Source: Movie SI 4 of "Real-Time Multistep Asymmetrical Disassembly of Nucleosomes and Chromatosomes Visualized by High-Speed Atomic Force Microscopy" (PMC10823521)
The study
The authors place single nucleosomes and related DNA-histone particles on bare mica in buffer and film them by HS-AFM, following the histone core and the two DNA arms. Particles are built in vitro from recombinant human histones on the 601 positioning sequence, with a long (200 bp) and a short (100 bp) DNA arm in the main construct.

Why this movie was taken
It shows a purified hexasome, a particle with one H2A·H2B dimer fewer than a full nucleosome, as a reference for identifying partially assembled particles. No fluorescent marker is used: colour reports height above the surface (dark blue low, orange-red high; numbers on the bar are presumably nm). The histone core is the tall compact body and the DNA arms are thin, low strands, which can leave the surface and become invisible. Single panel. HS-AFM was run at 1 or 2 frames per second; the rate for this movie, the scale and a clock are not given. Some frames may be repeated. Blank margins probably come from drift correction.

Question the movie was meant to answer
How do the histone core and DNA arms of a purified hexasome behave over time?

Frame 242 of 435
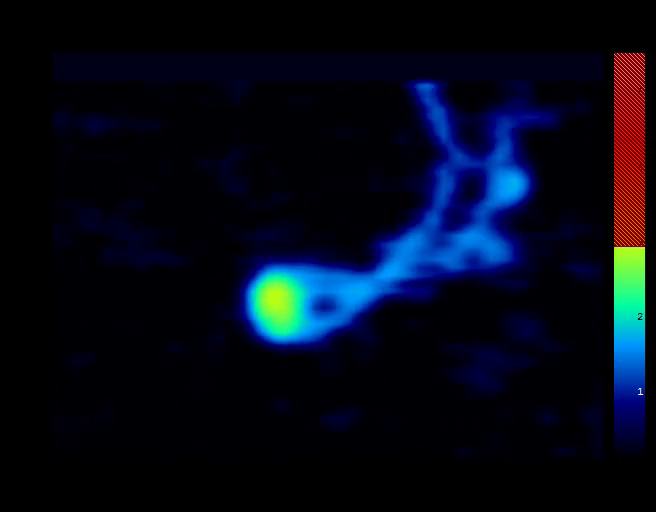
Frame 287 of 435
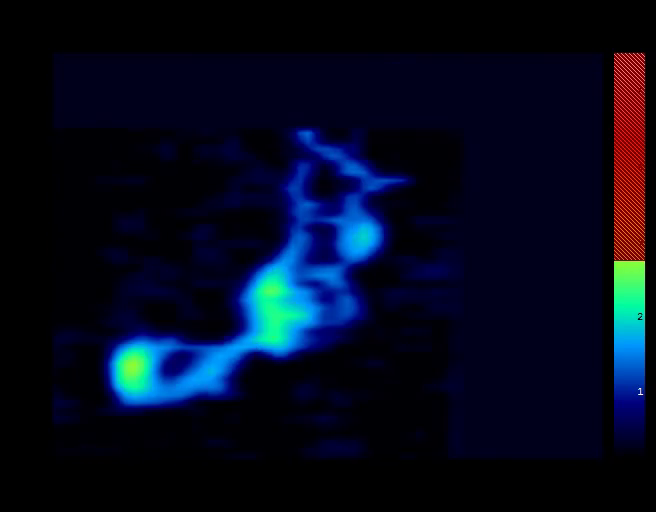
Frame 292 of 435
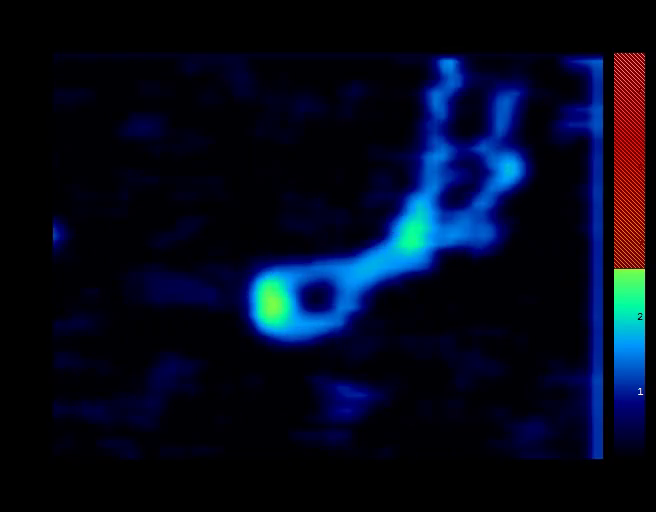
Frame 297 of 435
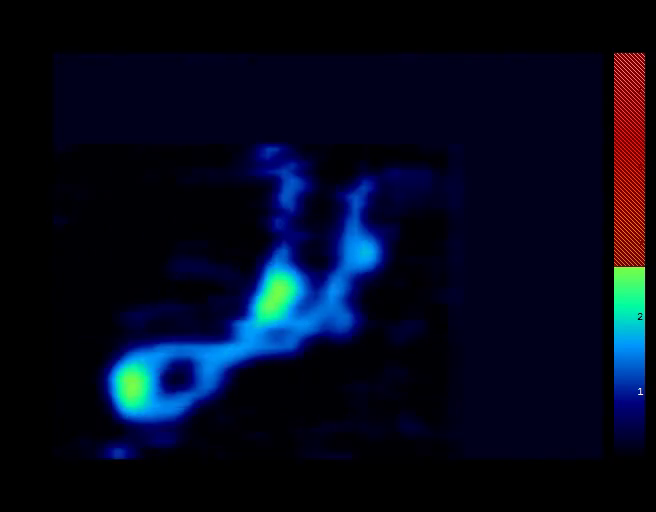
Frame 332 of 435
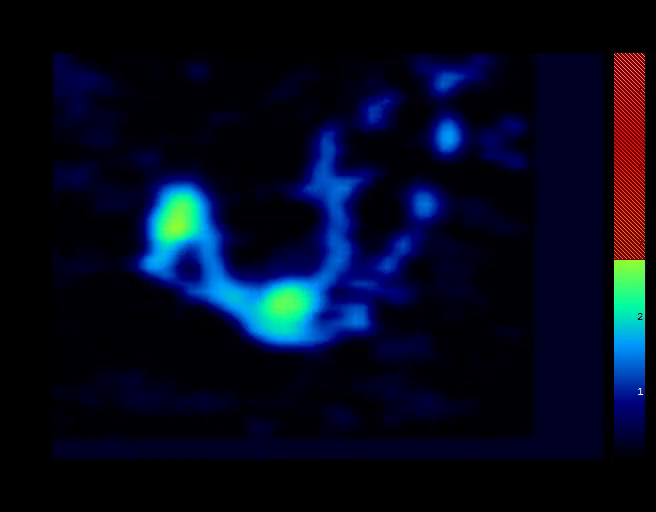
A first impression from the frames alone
A mobile body takes up position on the existing DNA fork and stays associated with it. Seen: the arms already form a Y before any extra body is on the DNA (frames 242, 249, 261). A streak and then a compact spot about 2.1 nm high appear on the far side of the core (249, 261). A body about 2.6 nm high then appears on the joined DNA beside the core, and by frame 273 it sits almost exactly where the fork was. It stays at or near the fork to frame 435, through swings of the whole particle. Inference: two DNA strands held close may make a preferred binding site for a histone or histone subcomplex, so a crossing created by unwrapping could capture free histones. Known: histones bind DNA electrostatically, and other chromatin proteins favour DNA crossings. The body's identity, and the link between the spot and the body, are inferred.

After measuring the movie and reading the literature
Loose histone piece lingers where DNA arms split
In one filmed particle, a small body, probably a histone piece shed by the core, settled within a few nanometres of an already existing split in the DNA and was still there when the film ended 17 seconds later, but in another film a loose spot beside a particle with such a split was not seen to settle on it.

The count first: one particle, one arrival. Preference for forks cannot be tested with these files, and the one other case that bears on it goes against it. In nucleosome movie SI 2 a fork without a body is present for roughly 46 scans; a spot then appears beside the core, and no body settles on the fork. Spots beside an existing fork were therefore followed by a body there in 1 of 2 cases.

What is seen is sound. A hexasome pays out its DNA, and the arms lie together before splitting in a Y. The main movie is 88 distinct scans. In 21 of the 25 scans before any extra body, the fork was measurable, 25.6±1.8 nm from the core. A spot appeared left of the core for two scans. In the next it was gone and an elongated body lay on the joined DNA; one scan later a body stood 5 nm from the old fork. It was present in all 34 remaining scans, about 17 s, within 6 nm of the nearest branch point in 32 of 33.

Several measurements weaken a strict reading. That distance is biased, because the body shapes the skeleton. Three strands clearly leave the body in only 11-14 of 34 scans. The body leans onto the upper arm in 27 of 33 scans and once lay 17 nm from the old fork position. Body and fork distances along the DNA covary, but shuffling is significant only later (p=0.12 early, 0.023 late), so a fixed stopping place on one strand is not excluded. By chance, 12-19% of visible DNA is that near the fork.

Nor does the evidence favour capture of free histones. The body was first on DNA beside the core, and the core lost about the volume the body's place gained, which suggests release from this core. Whether the spot and the body are one object is unresolved.

Bodies linger near junctions in 2 of 4 other movies, without a fork seen first; in the chromatosome the body leaves after about 70 s and the junction remains.

The paper prints this event in Fig 2A, as a dimer that rebinds "before gliding away" along one arm, and Fig SI 5A prints the earlier fork. What is left is small: in this record the fork came first and the body had not glided away at the end. The nearest opened relative, an archaeal histone that bridges duplexes, uses a module canonical histones lack. Cause and contact are untested.

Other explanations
1) Fixed contour position on one strand (601 edge or linker), with the fork merely nearby. For: contour distance to the body varies little (29.1±2.9 nm), and the body leans to one arm in 27/33 scans. Against: covariation with the fork (biased). Not separated by a check. About 0.3.
2) Chance landing and slow sliding; n=1, 12-19% chance proximity. About 0.25.
3) The body makes the fork: refuted for its origin (21 measured forks before arrival); not for later upkeep, since the junction survives wide arm opening after scan 67. Forks persist without a body in SI 2, and in SI 7 after the body leaves.
4) Spot and body are different objects. For: core volume did not fall while the spot was present (333±4 vs 335±21), only afterwards. Against: the authors treat them as one dimer and their own volume trace dips near 25.5 s. Unresolved, about 0.35; compatible with the other rivals.
5) Tip dragging cannot be excluded; the authors do not rule out scanning influence. Repeated frames and colour scaling do not produce the body. About 0.1.

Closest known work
PMC10823521 (source, opened): the same event, printed as ejection, rebinding and gliding along an arm. Left as new: in this one record the fork came first and the body was still near it at the end.
PMC10516927 (opened, passages): archaeal histone MJ1647 tetramers bridge two duplexes through a special C-terminal module, unlike canonical histones; the authors call it, to their knowledge, the first such histone. Same idea of one histone complex holding two duplexes; differs in organism, assay, and no pre-existing fork. It does not show that canonical dimers bridge.
PMC7881002 and PMC10406861 (abstracts only): HS-AFM open intermediate of H2A.B nucleosomes; spontaneous histone exchange. Neither abstract mentions forks.
Linker-histone preference for crossings is background knowledge; the search gave no direct match.

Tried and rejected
A ring-crossing count round the core was threshold-sensitive and mistook secondary splits for the fork; skeleton branch points replaced it. Tall-pixel volumes were too noisy for a mass balance. Total volume in a fixed box (899±61 before, 985±120 with the spot, 974±97 after) cannot show whether mass came from solution. Contour-distance shuffling did not separate fork-following from a fixed position. Forks in other movies were judged by eye; only the SI 7 body distance was tracked.

